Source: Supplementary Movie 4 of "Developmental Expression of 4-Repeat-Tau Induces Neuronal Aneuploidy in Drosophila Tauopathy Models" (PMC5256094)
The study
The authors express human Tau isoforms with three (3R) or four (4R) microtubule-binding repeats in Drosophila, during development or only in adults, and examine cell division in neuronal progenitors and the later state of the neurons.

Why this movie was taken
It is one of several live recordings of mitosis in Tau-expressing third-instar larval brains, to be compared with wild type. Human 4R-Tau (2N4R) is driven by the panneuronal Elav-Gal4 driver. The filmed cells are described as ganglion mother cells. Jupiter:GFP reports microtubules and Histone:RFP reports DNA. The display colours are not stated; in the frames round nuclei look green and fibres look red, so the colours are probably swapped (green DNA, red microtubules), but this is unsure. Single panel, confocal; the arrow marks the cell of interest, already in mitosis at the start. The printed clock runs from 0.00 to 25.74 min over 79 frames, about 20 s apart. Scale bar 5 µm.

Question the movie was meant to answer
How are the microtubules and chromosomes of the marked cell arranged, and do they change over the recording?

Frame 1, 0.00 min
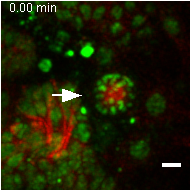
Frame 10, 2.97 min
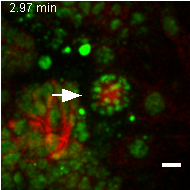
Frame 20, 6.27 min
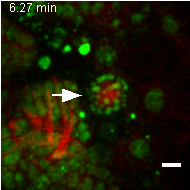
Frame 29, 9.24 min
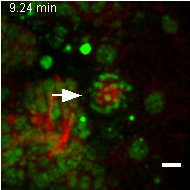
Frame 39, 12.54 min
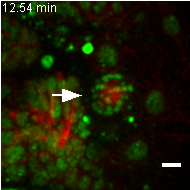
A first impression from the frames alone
Probable polyploid chromosome set of mostly individual bodies. Seen: many short, compact chromatin bodies fill one optical section, on the rim and over the centre, and rim arcs repeatedly resolve into more separate bodies. Known: diploid fly cells have eight chromosomes, so arms and chromatids can explain only about this many bodies in the entire cell, not one plane. Inference: the cell has probably gone through at least one failed division or a genome reduplication. The two routes differ: failed division gives separate chromosomes, while reduplication without mitosis can give side-by-side diplochromosomes. Because the cell was already in mitosis at the start, polyploidy may be the cause of the poor spindle rather than its result.

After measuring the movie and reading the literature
Tau-filled fly brain cell probably carries extra chromosomes
In one Tau-expressing fly brain cell about twenty separate chromosome pieces are seen in one view, which suggests but does not prove extra chromosome sets, and the source paper already reports that such circular cells have extra DNA.

The tests that would decide this come first: a full z-stack, DNA content against a diploid mitosis, a centromere count and a film of the previous division. None can be run on this file, so polyploidy of this one cell is inferred.

The bodies are real. They are recognisable by eye through the recording and no frames repeat. At middle settings about 20 are counted early (21-22 in frames 1-15), 13-17 on the rim and 5-8 over the centre. Strict settings give 4-12 and connected components a median of 8. Numbers fall to about 14 as signal drops by a third, so no new bodies appear with time.

Does this mean extra chromosomes? A diploid fly cell has eight; fully separated arms and chromatids could give about 22 bodies in all (established knowledge). About 20 is inside that ceiling, but would need nearly all of them apart and in one view. The Methods do not say whether the movie is a slice or a projection. My first comparison had an off-centre region in Movie S3. Rerun with matched settings, the cell gave 12-30, two S3 cells 1-10 and the S2 cell 1-16; it exceeded every control frame at each of 12 settings. The controls are smaller and more blurred, and the detector misses some of the about 10 blobs visible in an S3 ring. Chromatin area argues the other way: 36 µm2, no more than in one S2 frame (36.8) and less than in no-Tau S5, whose scale bar is doubtful. I put more than 2n at about 80%, leaning on the paper's fixed-cell data.

The paper reports this already. Fig 4G says circular mitotic figures show 'an increased DNA content', Movie S4 is its live example of that class, and Fig 6A,B shows >4n spreads. The nearest outside paper, PMC4833329, counted 20 chromosomes in one hTau wing-disc cell, inferred new S phase in blocked cells, and saw abnormal chromosome numbers in neuroblasts.

Untested: failed division against reduplication, and whether polyploidy causes the poor spindle. The cell is in mitosis from the first frame and no centrosome or centromere marker is present. Tau excess, acting through Klp61F, can give monopolar spindles by a route that needs no earlier polyploidy (PMC4833329).

Verdict: many bodies confirmed in 1 of 1 cell, polyploidy probable, cause unknown. What is new is only a rough count in one live cell, so novelty and interest are low.

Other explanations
1. Diploid cell with splayed, condensed arms and separated chromatids: about 15%. For: about 20 is not above the diploid ceiling of about 22; a normal-timing S3 cell shows about 10 blobs by eye; Fig 6A labels as 2n a 4R-Tau spread with many small bodies. Against: nearly all arms and chromatids would have to be separate and within one view.
2. Noise or projection: under 5% that the bodies are unreal, since they persist by eye. A z-projection is possible, as the Methods give only 'inverted confocal microscope (Zeiss LSM710)'; this would remove the 'one plane' argument.
3. Large neuroblast, not a ganglion mother cell: possible, as Elav-Gal4 is active in neuroblasts (Sup Fig 2 caption). It would explain the size, not the number, and agrees with polyploidy.
4. Polyploidy as cause and not result of the poor spindle: cannot tell. The film starts in mitosis. Tau excess acting through Klp61F gives monopolar spindles (PMC4833329), a route that needs no earlier polyploidy.

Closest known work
PMC5256094 (source, opened): same driver, Tau isoform and cell class; states increased DNA content in circular figures and shows >4n karyotypes. Differs only in not counting the live cell.
PMC4833329, Bougé and Parmentier 2016 (opened), nearest outside paper: 'Tau excess induces poly and aneuploidy'; 20 chromosomes counted through focal planes in one wing-disc cell; infers blocked cells 'have undergone new S phase'; hTau neuroblasts with monopolar spindles and abnormal chromosome number. Differs: fixed tissue, 0N4R Tau. It cites Heck 1993 for klp61F neuroblasts (not opened).
PMC12440172 (opened): sqh neuroblasts become polyploid by failed cytokinesis and keep cycling; different cause.
Left as new: only a rough body count in one live cell.

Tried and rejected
First detector control: faulty for the S3 ring, as the region was off centre and cut it, giving 3; rerun centred in a check (5-8 at loose and middle settings on single frames). Even then it undercounts the about 10 seen by eye. At the loosest setting S2 reaches 16, so the gap to S4 (24-30) is narrower than 2-7 against 17-20 suggested.
Rise in number with time: not found.
Ploidy from the interphase ratio: dropped.
Chromatin area: not larger than in S2 or S5; it does not support polyploidy, though S5's scale bar is doubtful.
Search for circular mitotic figures by name: no closer match.

